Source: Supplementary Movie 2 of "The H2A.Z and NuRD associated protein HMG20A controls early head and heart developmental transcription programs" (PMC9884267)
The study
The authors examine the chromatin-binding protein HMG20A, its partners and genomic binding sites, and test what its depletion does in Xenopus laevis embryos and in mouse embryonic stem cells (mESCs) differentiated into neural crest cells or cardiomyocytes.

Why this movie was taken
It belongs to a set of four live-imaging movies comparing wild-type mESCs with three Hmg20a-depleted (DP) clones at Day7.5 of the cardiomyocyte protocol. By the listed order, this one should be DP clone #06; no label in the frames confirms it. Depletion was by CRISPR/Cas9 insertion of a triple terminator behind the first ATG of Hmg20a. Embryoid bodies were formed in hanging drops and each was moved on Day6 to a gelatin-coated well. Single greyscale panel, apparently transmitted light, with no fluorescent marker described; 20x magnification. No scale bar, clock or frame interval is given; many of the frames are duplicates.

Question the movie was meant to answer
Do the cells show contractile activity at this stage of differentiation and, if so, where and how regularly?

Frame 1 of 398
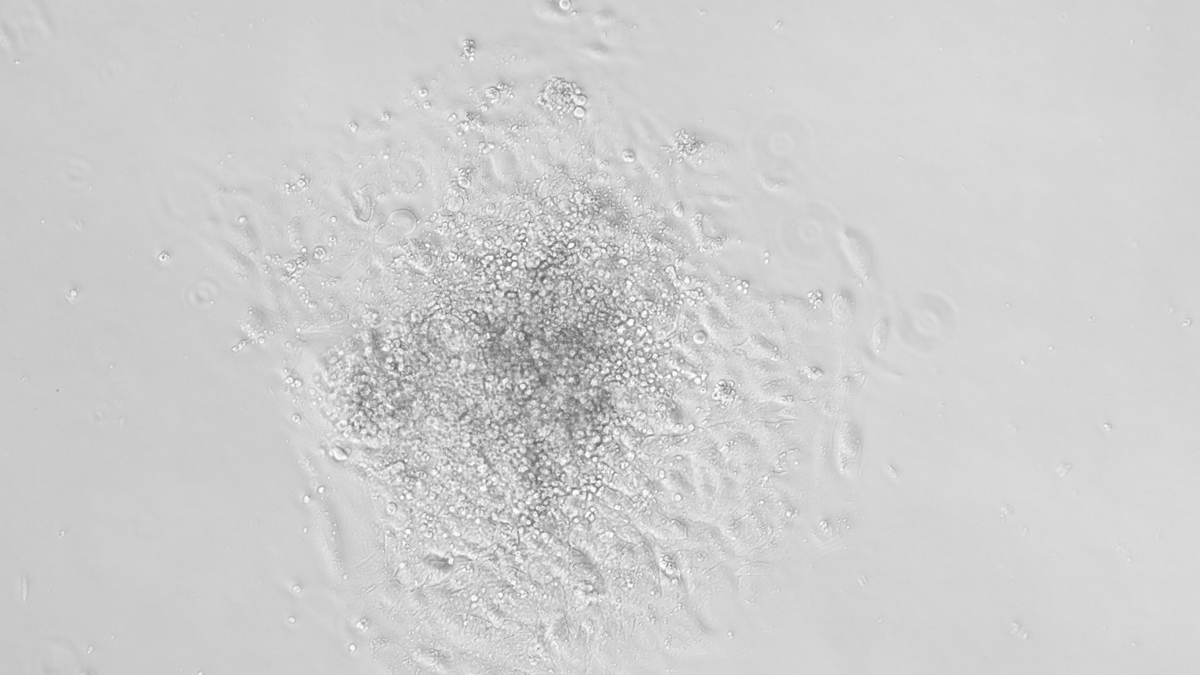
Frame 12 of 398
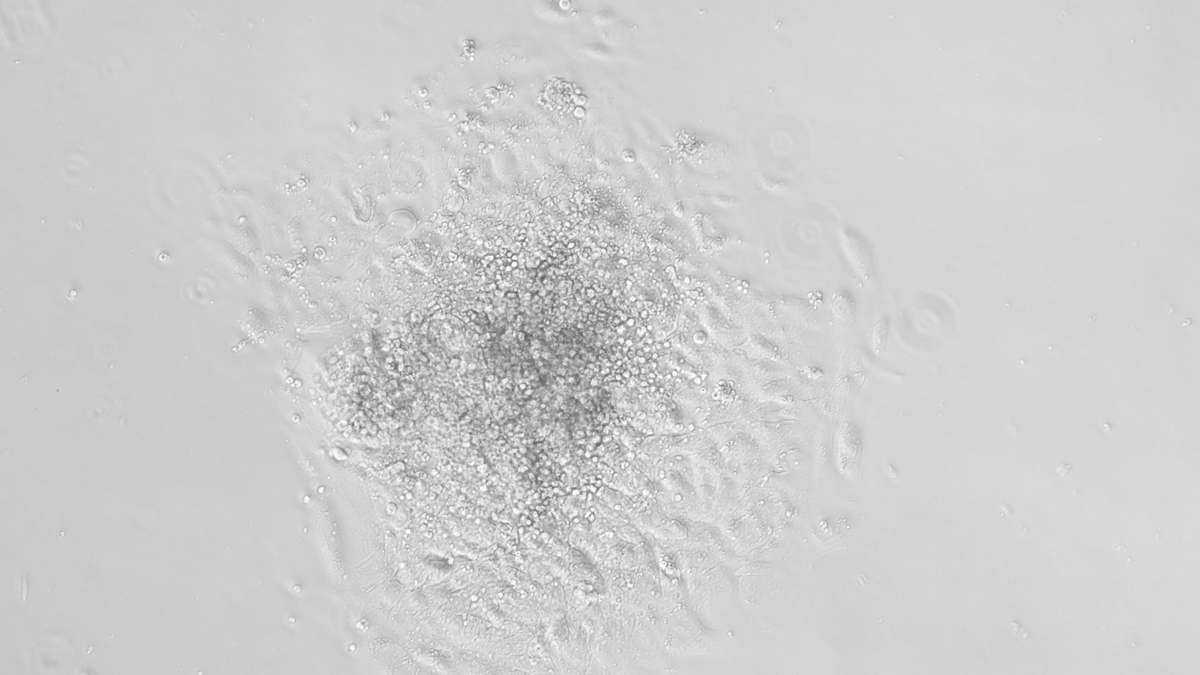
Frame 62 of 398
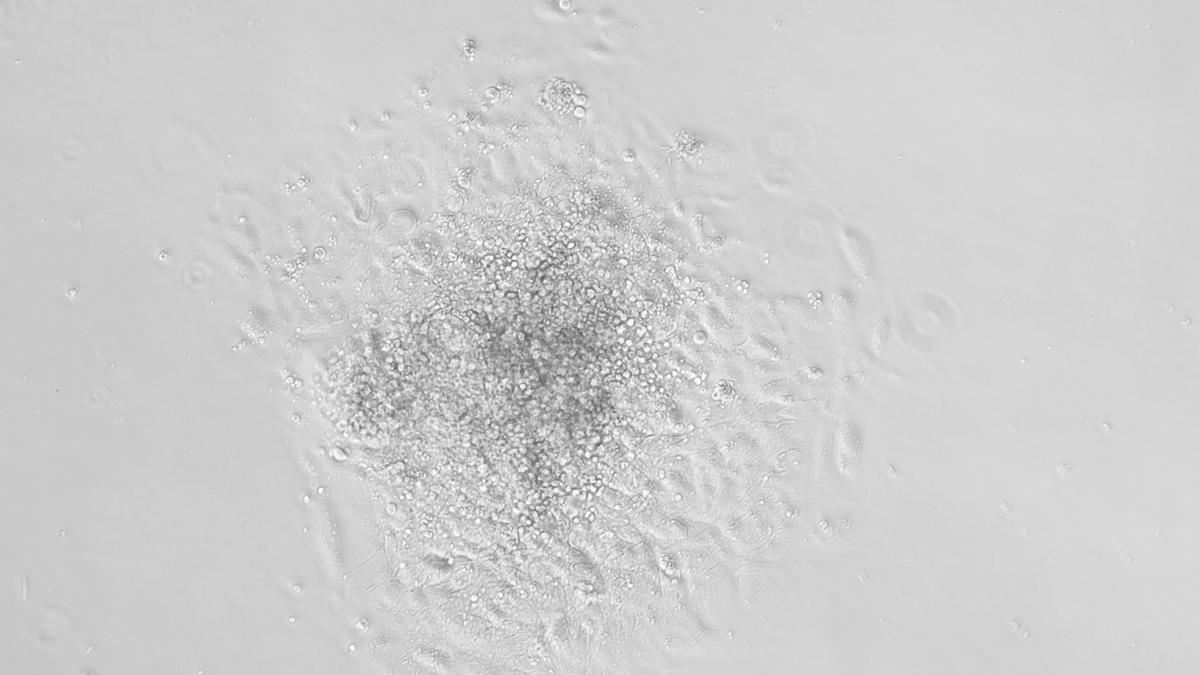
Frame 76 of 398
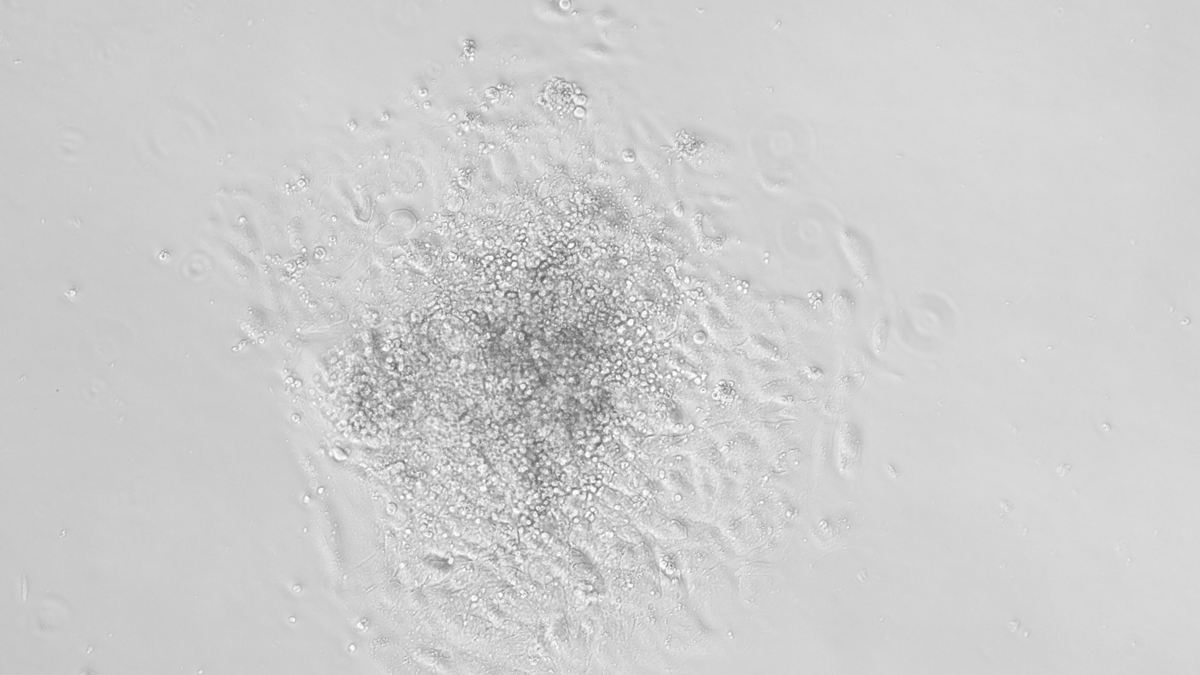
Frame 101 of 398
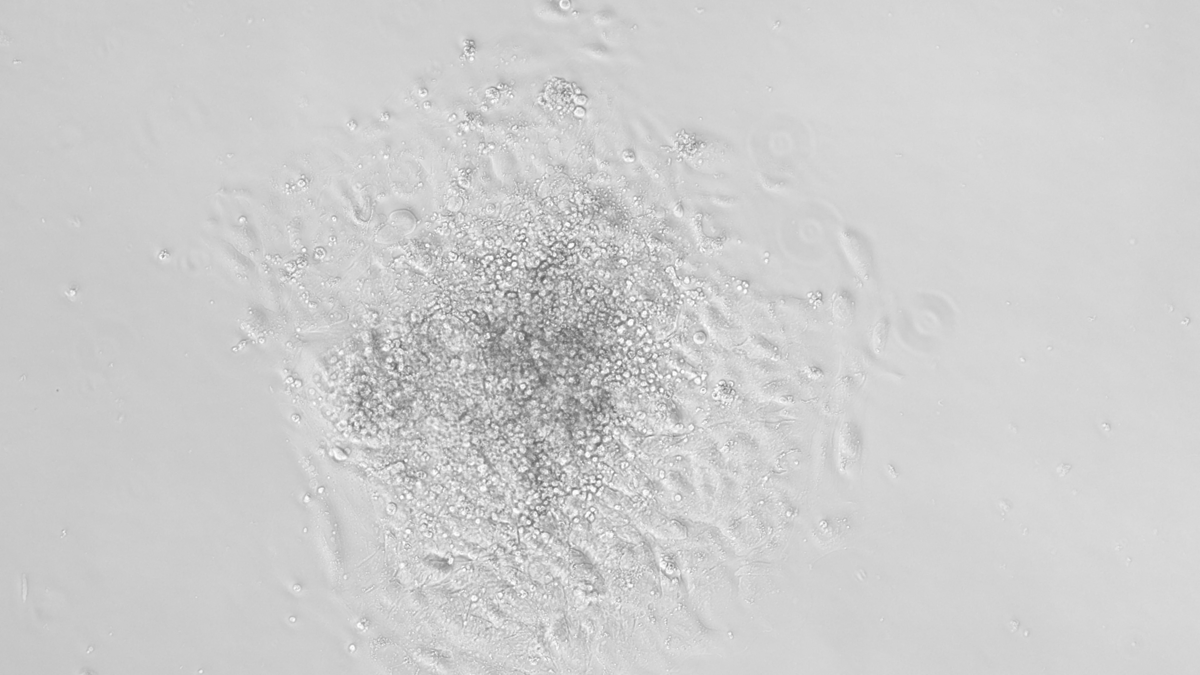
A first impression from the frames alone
No contraction at tissue or single-cell level. Seen: core, lobe and outgrowth cells keep the same spacing in every sampled frame, while faint particles in the medium move, so time is passing. From the notes: the companion wild-type culture beats about every 42 frames. Established: poorly coupled cardiomyocytes can still twitch singly. Inference: the absence of scattered twitches as well as a group beat fits missing, delayed or electrically silent cardiomyocytes better than loss of coupling alone. One field cannot prove that HMG20A loss is the cause.

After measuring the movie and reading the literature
HMG20A-depleted heart-cell culture shows no beating
In this movie a clump of mouse stem cells lacking the protein HMG20A shows no measurable heartbeat-like motion on day 7.5, while two normal clumps beat steadily; the paper already counts this result and reads it as delayed heart-cell development.

The culture in this movie does not beat as a tissue. The stronger claim, that no single cell twitches, cannot be settled: staining, calcium imaging, pacing and rescue are not available, and fine motion in the thin outgrowth may be lost to compression.

The 398 frames carry about 57 distinct images. Using one frame per image, I mapped displacement. In dense tissue 0 of 473 tiles ever moved by more than 0.2 px; the largest transient was 0.08 px, against 2.44 px in wild type. Over all textured tiles, 0 of 1260 were both rhythmic and moving, against 1117 in wild type. Wild type is a working positive control: its two bodies each beat regularly, about every 41 and 46 frames. The reader's 42 describes one of them. In both other depleted movies 0 of 1260 tiles were rhythmic and moving.

Some measurements go the other way. Eleven of 740 thinner-tissue tiles moved repeatedly. Nine lie on the left margin, where an out-of-focus object drifts past and specks slowly change; one is another speck; one at the frame edge is unexplained. Two thin tiles pass the rhythm cut at under 0.1 px and were not inspected. Artificial 1-px twitches were recovered at 5 of 5 dense or inner sites at both compression levels, but at only 4 of 6 thin sites under heavy compression; 2 px was recovered at all six.

The reader preferred missing, delayed or electrically silent cardiomyocytes over lost coupling. The movie cannot separate these. The paper favours delay: depleted cells did not beat in time at day 7.5, citing these movies and Fig. 5G, and more beat by day 10. About 22% of clone #06 bodies beat on day 7.5 and about 58% on day 10, against about 98% of wild type on day 7.5. Cardiac genes are reduced in three of three clones, and clone #26 at day 7.5 resembles wild-type day 6. The Discussion also suggests disturbed calcium signalling. As some #06 bodies do beat at this stage, one silent body fits the reported majority and does not show an absolute block; that HMG20A loss silenced this body is inferred.

The nearest other paper reports the same failure after loss of ZNF512B, an HMG20A-associated protein; Pten and HIF-1alpha loss also reduce beating. What remains new is a motion measurement with a detection limit. The observation is what the movie was published to show, so I score it low.

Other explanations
1. Cardiomyocytes present but electrically or calcium silent: about 8%. For: the Discussion suggests lost S100A6-linked calcium signalling. Against: reduced cardiac genes suggest fewer or younger cells. Untested: no calcium recording or pacing in the passages read.
2. Cardiomyocytes twitching singly, uncoupled, below detection: about 6%. For: 1-px twitches in thin outgrowth were missed at 2 of 6 sites under heavy compression, and two thin tiles pass the rhythm cut at <0.1 px rms. Against: 0 of 1260 tiles both rhythmic and moving.
3. Very slow or paused beating, silent only in this short clip: about 5%. Against: no tissue event over about 9 wild-type periods.
4. Frozen or compressed video hides a tissue beat: about 1%. Against: drifting objects are visible; the wild-type beat survives in a file with the same frame structure.

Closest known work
PMC9884267 (source, opened): the same finding, counted over many bodies; what is left as new is only a motion measurement with a detection limit. Nearest other paper: PMC13458389 (opened, passages): loss of ZNF512B, an HMG20A-associated protein, leaves day-7.5 bodies failing to form beating cardiomyocytes in a closely matching protocol; different gene, and its day-4 bodies are larger. PMC8425920 (opened, passages): Pten loss lowers the embryoid-body beating rate and cardiac genes; different gene. PMC4927095 (opened, passages): HIF-1alpha loss lowers the percentage of beating bodies, beat frequency apparently unaffected; different gene and protocol. PMC10418709 (opened, passages): trophoblast-conditioned medium delays beating; external cause. PMC3634827 (not opened, search listing only): an Lsd1 hypomorph has mouse heart defects.

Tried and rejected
Raw tile displacement first suggested motion at the margins; detrending, mapping and close-up viewing traced most of it to a drifting out-of-focus object and slowly changing specks, leaving one bottom-edge tile unexplained. Frame-difference peaks every ~6-7 frames are source-image refreshes in all four movies, not beats. Intensity-variance maps show streaks and isolated specks but no contracting zone. The pixel-level 0.5-px threshold map marks noise in flat background and was not used. Earlier wording that no tile shows even a weak rhythm was withdrawn: two thin tiles do, below 0.1 px rms.

